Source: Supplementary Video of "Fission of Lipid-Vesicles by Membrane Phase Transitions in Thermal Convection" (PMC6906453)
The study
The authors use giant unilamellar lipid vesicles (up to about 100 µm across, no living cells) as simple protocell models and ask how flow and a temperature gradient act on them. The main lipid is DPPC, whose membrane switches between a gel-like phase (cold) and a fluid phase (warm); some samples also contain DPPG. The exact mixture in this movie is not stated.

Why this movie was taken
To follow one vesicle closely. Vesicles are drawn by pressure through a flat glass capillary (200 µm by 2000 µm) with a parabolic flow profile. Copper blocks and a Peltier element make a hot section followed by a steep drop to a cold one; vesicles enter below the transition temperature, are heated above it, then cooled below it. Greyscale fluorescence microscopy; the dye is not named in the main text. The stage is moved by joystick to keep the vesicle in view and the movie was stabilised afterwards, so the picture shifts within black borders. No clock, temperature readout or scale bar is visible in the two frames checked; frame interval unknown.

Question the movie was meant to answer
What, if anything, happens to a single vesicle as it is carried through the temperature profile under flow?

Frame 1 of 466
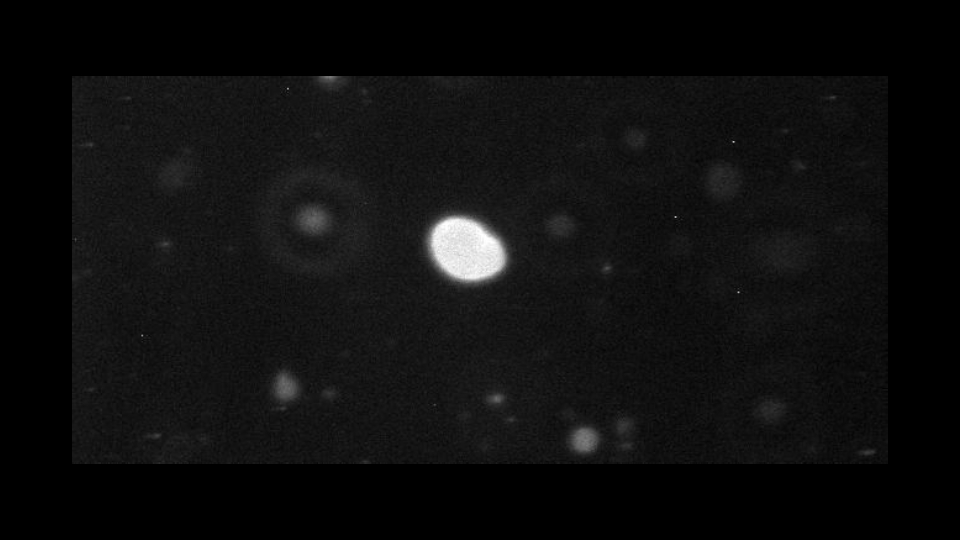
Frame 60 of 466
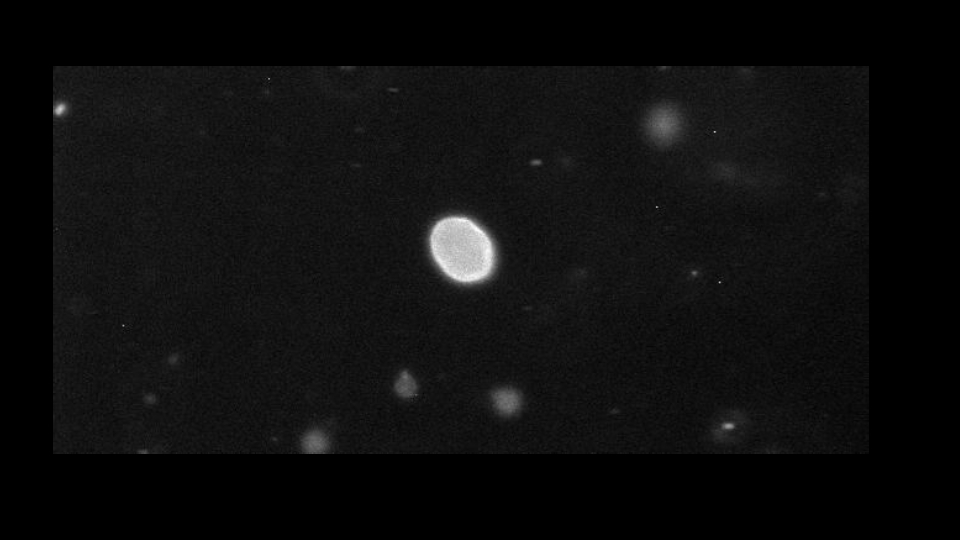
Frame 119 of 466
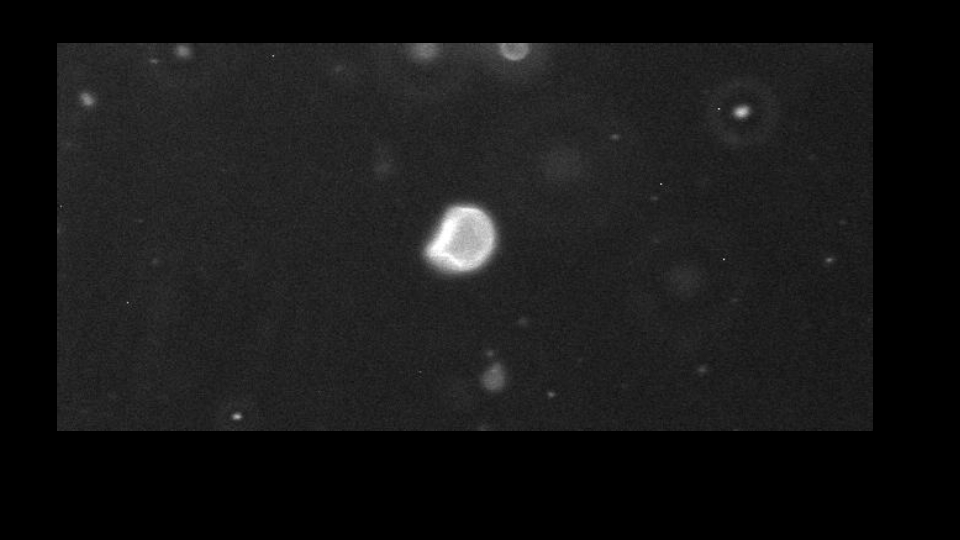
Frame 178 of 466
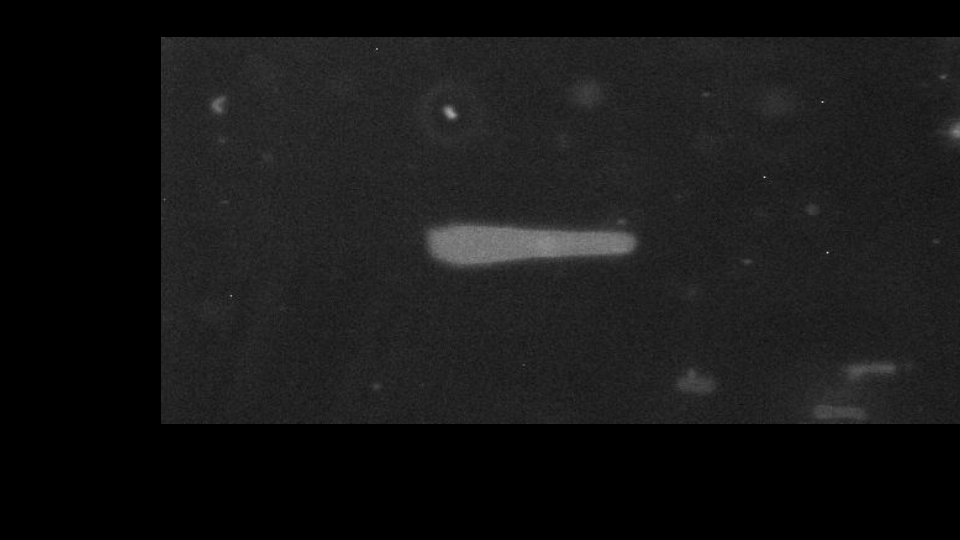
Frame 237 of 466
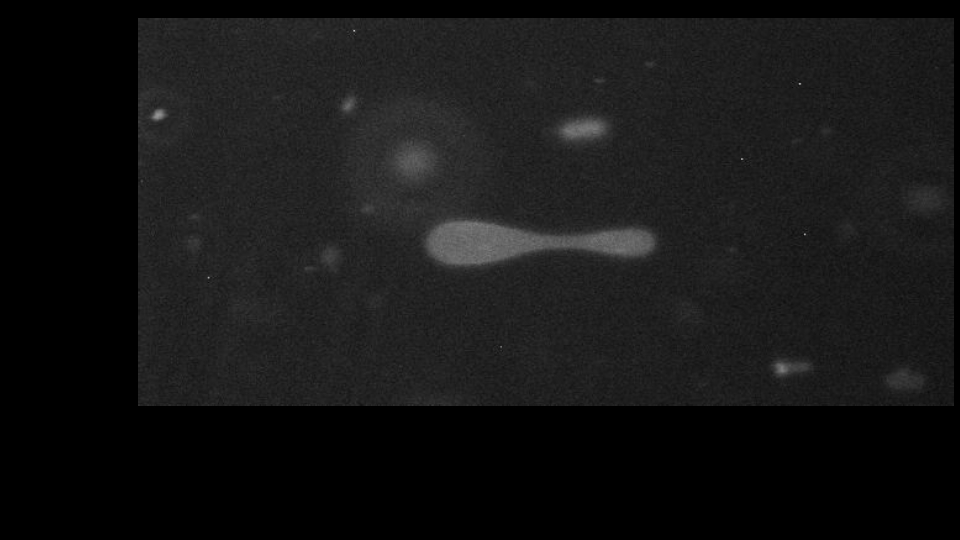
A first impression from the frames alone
The stiff vesicle probably buckles before it melts: views at matching tumbling phases stop repeating. Seen: the outline cycles regularly early on. Frames 1 and 54 look alike, frames 27 and 80 show the opposite tilt, and frames 14, 40 and 67 show upright smooth ovals, giving a period of about 53 frames. At the same phase, frame 94 (matching 40) has a deep creased dent, and frame 107 (matching 54) is rounder. My earlier note could not tell a deeper dent from a new view; this comparison favours a real shape change one tumble or less before melting. Known: DPPC has a gel-to-ripple pretransition a few degrees below melting, and bilayers soften near their transition. Inference: area gained at fixed volume while the shell still resists shear would buckle into facets, making the dent an early sign of heating.

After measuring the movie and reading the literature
Stiff vesicle probably creases just before it melts
In the one vesicle filmed, a slowly turning and already dented lipid shell repeats its outline for about one and a half turns, then probably gains a new crease about 35 frames before its membrane melts and stretches; why it does so was not measured.

This is one vesicle in one movie. The tests that would settle the cause (a temperature record, a lipid without a pretransition, more vesicles) cannot be run. The proposed refutation test was run and does not settle the matter: a rigid body allowed any orientation fits the outlines at about 0.5 px until frame 114, against about 0.33 px earlier, and requiring continuous motion separated the periods weakly in three settings and not in a fourth.

The first reader said that a stiff vesicle buckles before melting because its views stop repeating. The turning is real and regular. The vesicle always passes through upright, and silhouettes half a turn apart are mirror images, so it turns about the axis vertical in the image, as shear across the thin capillary would make it do. Any rigid body turning steadily like this must repeat in mirror image. It does so to 0.46 px at frames 60-80; the error then climbs to about 0.7 px by 86-95 and 1.6 px by 106-110. A body built from frames 16-62, size kept, predicts held-out frames 74-84 at 0.35-0.40 px and misses 86-90 by 0.80-0.94 px; blur does not reproduce the miss.

Two details were wrong. The period is about 50.6 frames, so frame 94 pairs with about 43-44, not 40. And a dent is present from frame 1, and shows up again at the same phase.

What looks new is a lower-right crease at frames 86-89, when the outline still matches its earlier mirrored pose to about 0.6 px. With clipping equalised, lower-right brightness exceeded the half-turn match in 6 of 15 frames against 0 of 13 control frames, but only the frames near 86-88 are that crease. The full-turn comparison gave 0 of 15, where earlier frames are too clipped to judge. Facets are plain by 115-123, then unroll as the membrane stretches. I put a real shape change before frame 115 at about 75%.

The cause is untested. Warming fits the timing, but no area gain was found before melting, and the paper's DPPC heat-capacity curve shows no clear separate pretransition peak. The pretransition is therefore an unlikely specific cause, about 10%.

The paper describes cold vesicles as spherical and undeformed and draws no creased stage. Gel-phase DPPC vesicles are known to buckle after electric pulses (PMC5859178). What remains is a probable new setting for known behaviour, in a single vesicle.

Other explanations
WHAT WAS SEEN
1. Rigid dented body with drifting turning axis, about 20%. For: dent present from frame 1; outline height drifts 65 to 71 px by frame 91; free rotation fits at 0.42-0.62 px until 114; path test weak. Against: crease in an outline-matched pose, 6 of 15 vs 0 of 13; error rises soon after 84; facets by 116-120.
2. Optics only (focus, light near the copper, saturation), about 5%. For: background, brightness and sharpness change at 97-113; early frames are clipped. Against: the crease comes at 86-89, before the background changes; blur control; it survives equal clipping against the half-turn match.

CAUSE, if the shape change is real (all untested)
3. Onset of the main transition, patchy softening or melting. For: leads into stretching at ~120; heat capacity rises from about 35 °C (Fig. 7a). Against: no area gain before 119. About 40%.
4. Thermal softening of the gel shell so shear dents it more. For: an existing dent. Against: shear not measured. About 25%.
5. Gel-to-ripple pretransition with area gain, the reader's idea. For: expected some degrees below melting (established knowledge). Against: no area gain seen; no clear peak in Fig. 7a. About 10%.
6. Change in flow: the last half-turn takes 22 rather than ~25 frames. About 10%.
7. Water loss or leakage buckling the shell, as after electric pulses. No independent volume measure. About 15%.

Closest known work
Nearest opened: PMC5859178. Gel-phase DPPC giant vesicles buckle into asymmetric shapes after electric pulses, losing volume while keeping lipid; it cites Knorr et al. 2010 on wrinkling of gel-phase giant vesicles. Same: gel shells dent and fold. What is left as new: the probable creasing happens in flow on the way to melting, with no electric field, in one vesicle.
PMC6906453 (opened): the source; same vesicle, cold state described as undeformed; no creasing stage.
PMC12874633 (opened): simulated hollow microgels buckle with one or many dents; different object and trigger.
From memory only: gel-phase vesicles buckling on volume loss; Leirer et al. on DPPC vesicle shape through the transition (cited by the source, not opened). Ten searches showed no title or opening on creasing of gel vesicles heated in flow.

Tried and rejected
- Full-turn outline comparison: weaker than the half-turn mirror test, orbit drifts (0.7-0.9 px even at 63-85).
- Full-turn crease comparison: 0 of 15, limited by clipping.
- Concavity depth: about 1 px from mask opening, uninformative.
- Crease brightness as a timeline: clipped early and late.
- Area gain before melting: none detected.
- Fixed-axis hull fit: 0.4-1.1 px even in training, so free rotation was used.
- Continuous-orientation path: too coarse; 1 of 4 settings shows no difference.
- Neighbouring vesicles as replicates: too small or cut off.

